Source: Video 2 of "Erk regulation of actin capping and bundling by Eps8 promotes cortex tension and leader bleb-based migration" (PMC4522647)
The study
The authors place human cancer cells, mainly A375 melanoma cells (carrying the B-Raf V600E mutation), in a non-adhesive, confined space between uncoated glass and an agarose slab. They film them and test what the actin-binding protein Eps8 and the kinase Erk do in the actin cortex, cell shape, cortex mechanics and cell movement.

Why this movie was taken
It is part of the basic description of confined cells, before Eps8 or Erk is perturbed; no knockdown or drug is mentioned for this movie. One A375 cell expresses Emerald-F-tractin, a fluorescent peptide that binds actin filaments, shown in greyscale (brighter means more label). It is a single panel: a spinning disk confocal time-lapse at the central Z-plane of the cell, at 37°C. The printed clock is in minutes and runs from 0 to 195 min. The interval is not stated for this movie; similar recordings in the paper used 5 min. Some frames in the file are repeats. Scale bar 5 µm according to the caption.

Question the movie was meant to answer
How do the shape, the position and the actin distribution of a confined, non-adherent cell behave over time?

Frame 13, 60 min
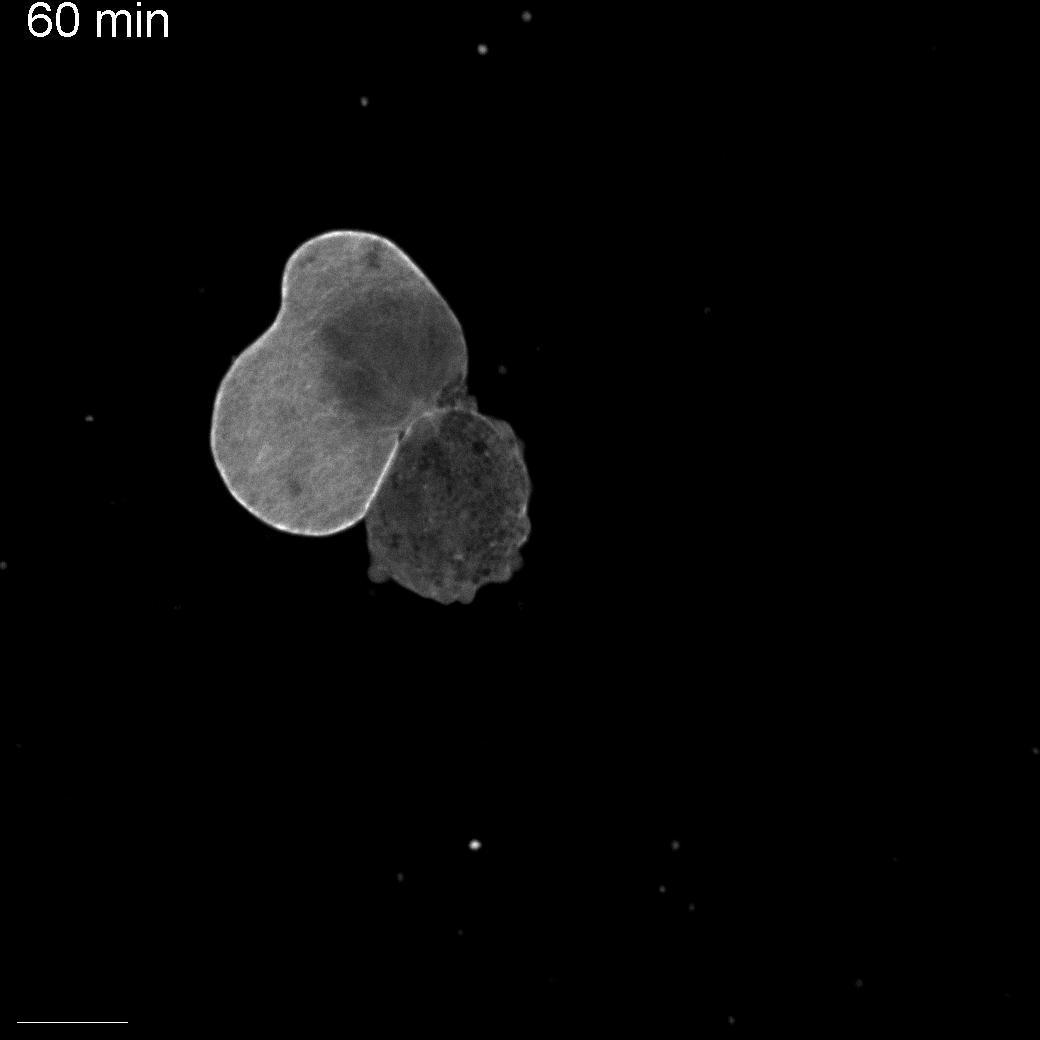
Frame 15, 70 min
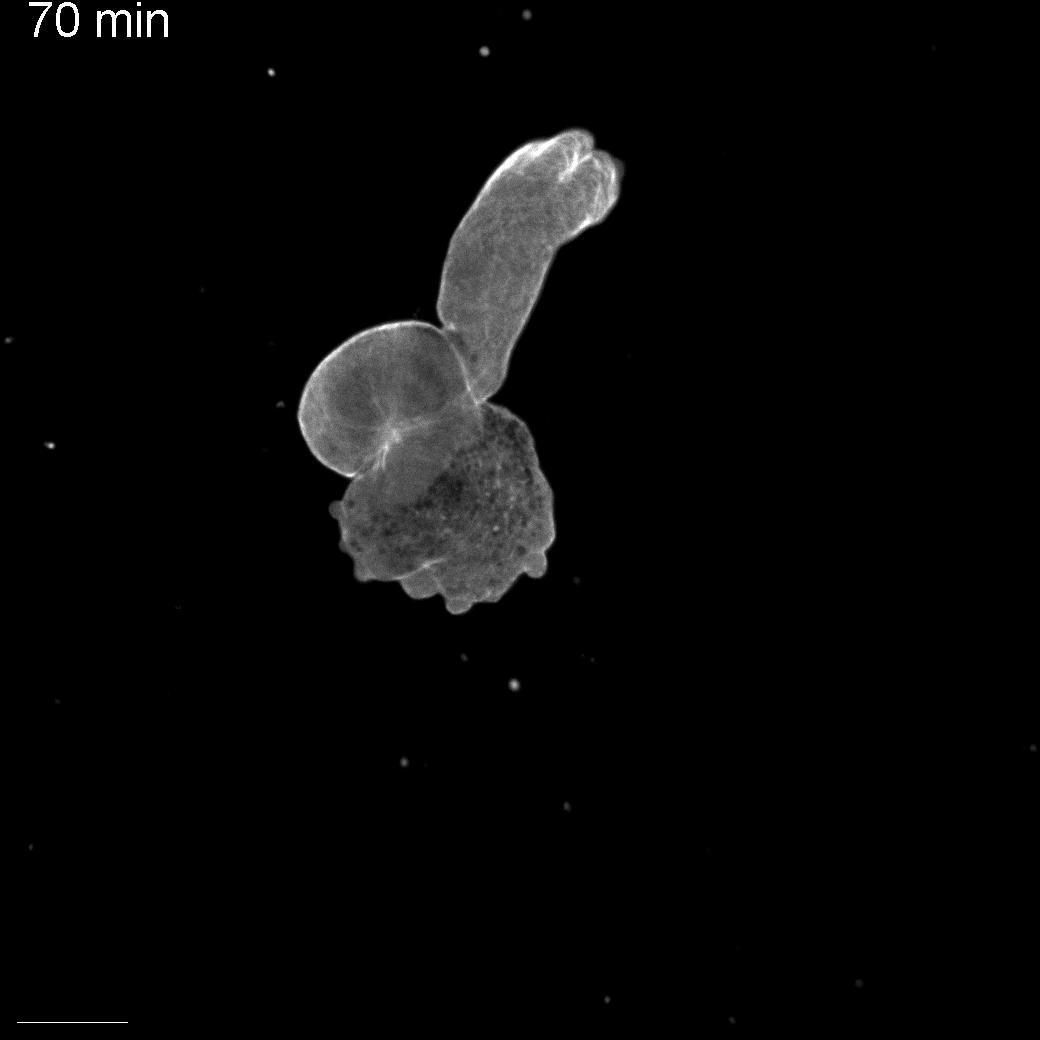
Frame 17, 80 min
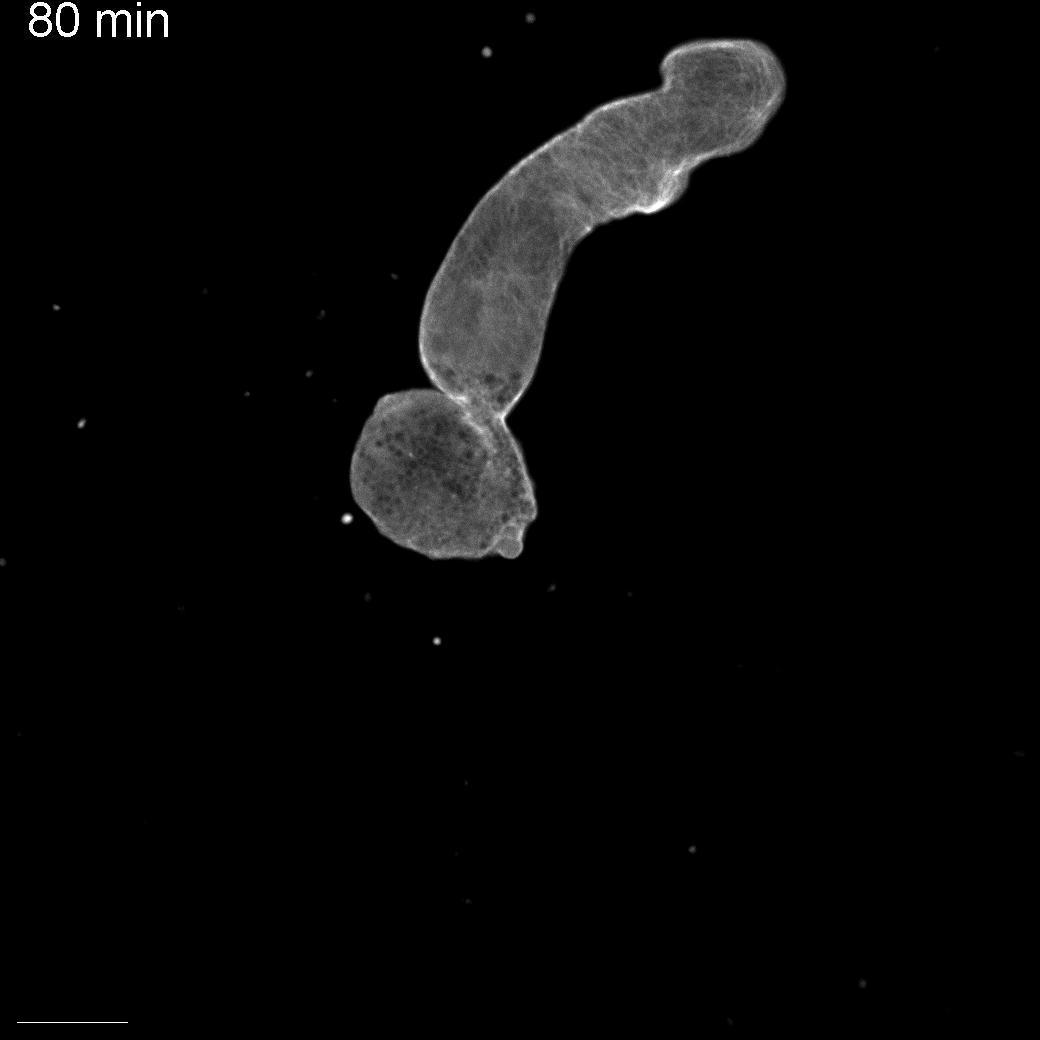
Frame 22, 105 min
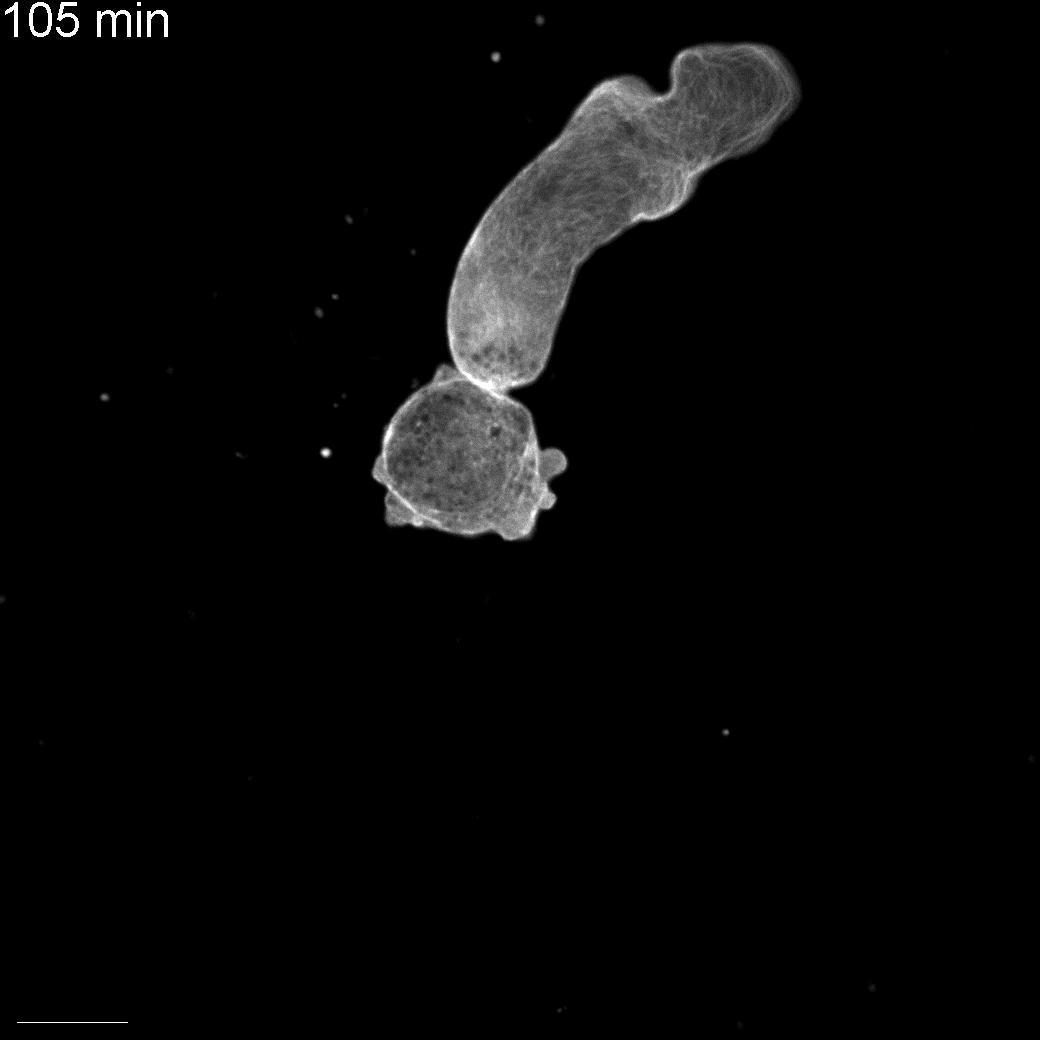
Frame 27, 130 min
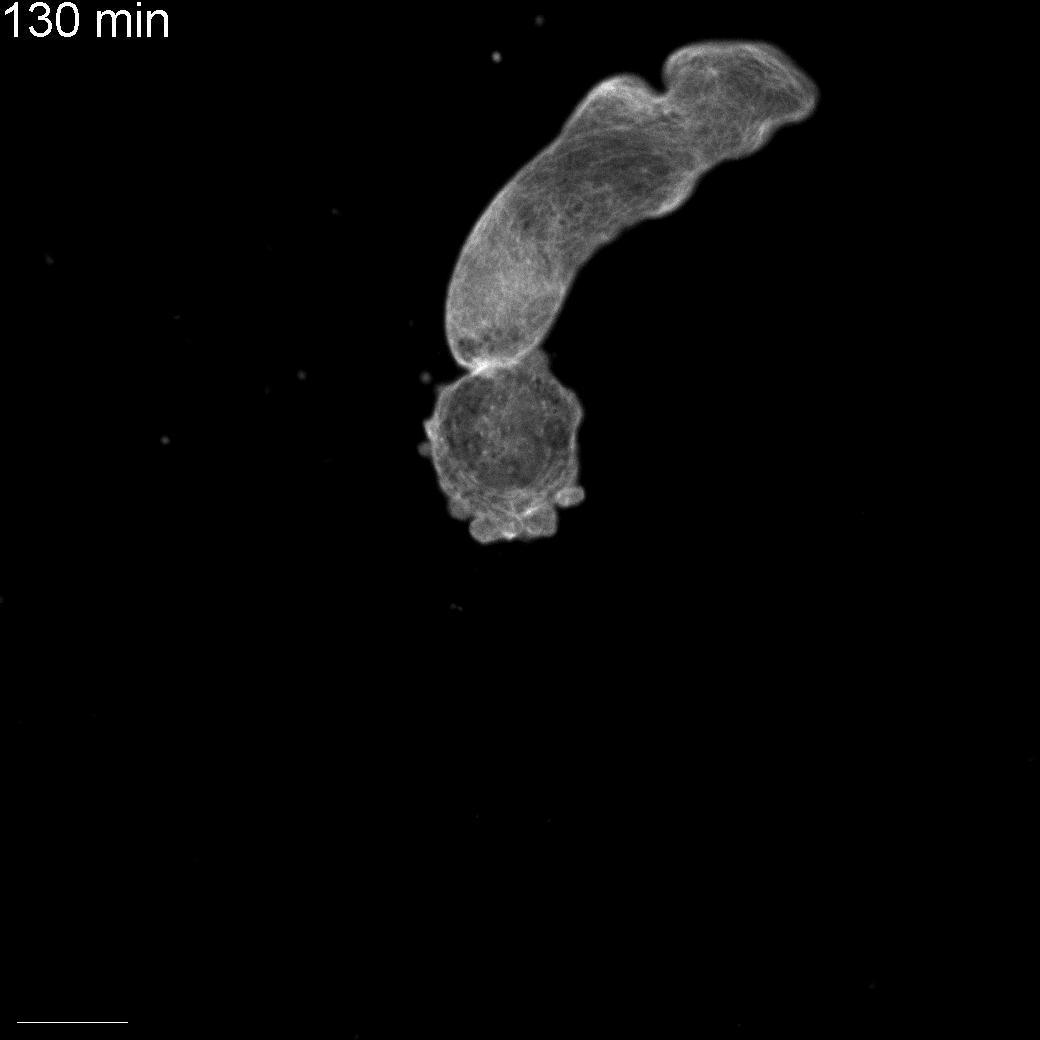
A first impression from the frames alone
The nucleus probably travels in the front bleb, while most organelles are left in the rear. Shown: a smooth probe-poor oval passes into a front compartment at 55-60 min. A similar region lies across the neck at 75 min and is missing from the rear by 80 min. A probe-poor patch then stays in the middle of the front until 195 min (clearest at 90, 110, 175 and 185 min), while the rear holds only granular, organelle-like contents. Established: confined stable-bleb cells are usually described with the nucleus in the trailing body and an organelle-poor leading bleb. Inference: this cell inverts that layout. Its nucleus was squeezed through a constriction up to three times in about 25 min (forward, back, forward) and then held in a tube narrower than the nucleus looked at 0 min. An organelle-rich rear without a nucleus would change which part has to be towed, and a nucleus acting as a piston or plug could help explain why the polarity locks.

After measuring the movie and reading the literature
Nucleus rides in the front bleb
In this squeezed melanoma cell most or all of the nucleus very probably slips through a narrow neck into the big leading bleb and stays there while most organelles are towed behind; this was seen in 2 of the 5 confined cells in which I could place the nucleus, one of them a mutant.

A confined melanoma cell can move by pushing out one huge "leader bleb" and dragging the rest behind. The usual picture puts the nucleus in the dragged part. The first reader thought this cell does the opposite. It very probably does, but what that does for the cell is untested, and there is no nuclear marker or z-stack to settle identity.

At 40-45 min the nucleus is a smooth disc ringed by actin in the body. By 60-65 min it lies in the first large bleb. At 70 min a smooth wedge reaches back through that bleb's neck while a second bleb grows next to it. At 75 min a smooth hourglass spans the second neck, and at 80 min no lobe is seen in the rear. So there are two forward entries with a partial return between; a complete return is not seen.

I tested the rear by exclusion. The largest organelle-free circle has radius 72-89 px in the early cell, on or over the nucleus. In the rear it is 25-45 px in 24 of 24 frames from 80 to 195 min, where a whole nucleus would nearly fill the space. Two results limit this. At 75 min, with a nuclear lobe visible in the rear, the circle was 41 px, so a small lobe could escape the test. And the dim patch in the front is a clear dip until about 145 min, shallow at 165 min and not distinct by 185 min, when only a smooth ovoid can be seen by eye.

Video 5 is the best support. In that cell, with a non-capping Eps8, the label leaves the nucleus black; it sits in the front bulb in many frames, ahead of a granular rear. Videos 1, 8 and 9 show the nucleus in the body. That makes 2 of 5 scorable cells, and 1 of 4 without the mutant: too few for a frequency.

A piston or plug that locks polarity is not supported. At 60-65 min the nucleus was already in a bleb that was then replaced, and the Video 5 cell keeps reshaping with its nucleus in front. Pressure as the driver is inference.

The source paper, the nearest I opened, writes that the bleb "generally excluded the nucleus", and Figure 1's cartoon draws it behind. It allows exceptions without describing this one. Searches found no report, but the likeliest paper could not be opened. I score it as a real, modestly interesting exception to a stated tendency.

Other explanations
1) Nucleus stayed in the rear and the front patch is thin-cortex cytosol. For: late patch contrast is weak and the front shows surface filaments. Against: hourglass at 75 min, and organelles throughout the rear. About 4%.
2) Nucleus in the rear but out of plane or hidden by organelles in Z. For: single plane, focus seems to vary at 100-130 min, no z-stack. Against: holds in 24 of 24 frames, and the rear is about as wide as the nucleus was. About 4%.
3) Nucleus split or part left behind. For: two lobes at 70-75 min, and the exclusion test cannot see a small lobe. Against: no rear lobe by eye at 80 min. About 4%.
4) Nucleus as piston or plug locking polarity (a separate claim about role). For: polarity settles at 80 min with the nucleus in front. Against: at 60-65 min it was in the front bleb, yet a second bleb replaced that one; in Video 5 the nucleus-front cell keeps reshaping and growing opposite blebs, though that cell is a mutant. About 10%.
5) Unusual or damaged cell (compatible with the main reading). For: the paper calls exclusion general. Against: it stays active and moves out of field. Cannot be excluded.

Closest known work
Nearest opened: PMC4522647 (source): same movie and cell type; says the nucleus is "generally" excluded and organelles are largely kept in the body. New beyond it: an explicit nucleus-front case with its passage, and a second one in Video 5.
PMC4328143, Ruprecht 2015, stable-bleb cells (word search inside only): related polarized shape; the passage returned did not address nuclear entry into the bleb.
PMC13364714, leader-bleb polarity in melanoma (word search inside only): related mode; only reference-list matches.
PMC8253594 and PMC8423822 (word search inside only): leader-bleb and channel migration of melanoma; no inverted layout found.
PMC9859759, LAP1 in constrained melanoma migration (word search inside only): by its abstract, nuclear adaptability to environmental constraints; no match for leader or stable bleb. Here the constriction is the cell's own neck.
PMC8684732, Adams 2021, survey of cancer cell anatomy in nonadhesive confinement: could not be opened; from its title, the likeliest place for this to be reported already.

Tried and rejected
Automatic splitting of front and rear failed or was unreliable at frames 10 and 12-15, so those frames rest on viewing. Automatic nucleus tracking in Video 5 failed on many late frames (tiny or no regions from 390 min on), so no duration is taken from it; the Video 5 claim rests on checks. Darkness alone as a nuclear marker in the front: the dip fades, so rear exclusion was used. That test was not sensitive to a small lobe. Link between nuclear position and speed or polarity lifetime: not testable here. Videos 3, 4 and 7 not opened.

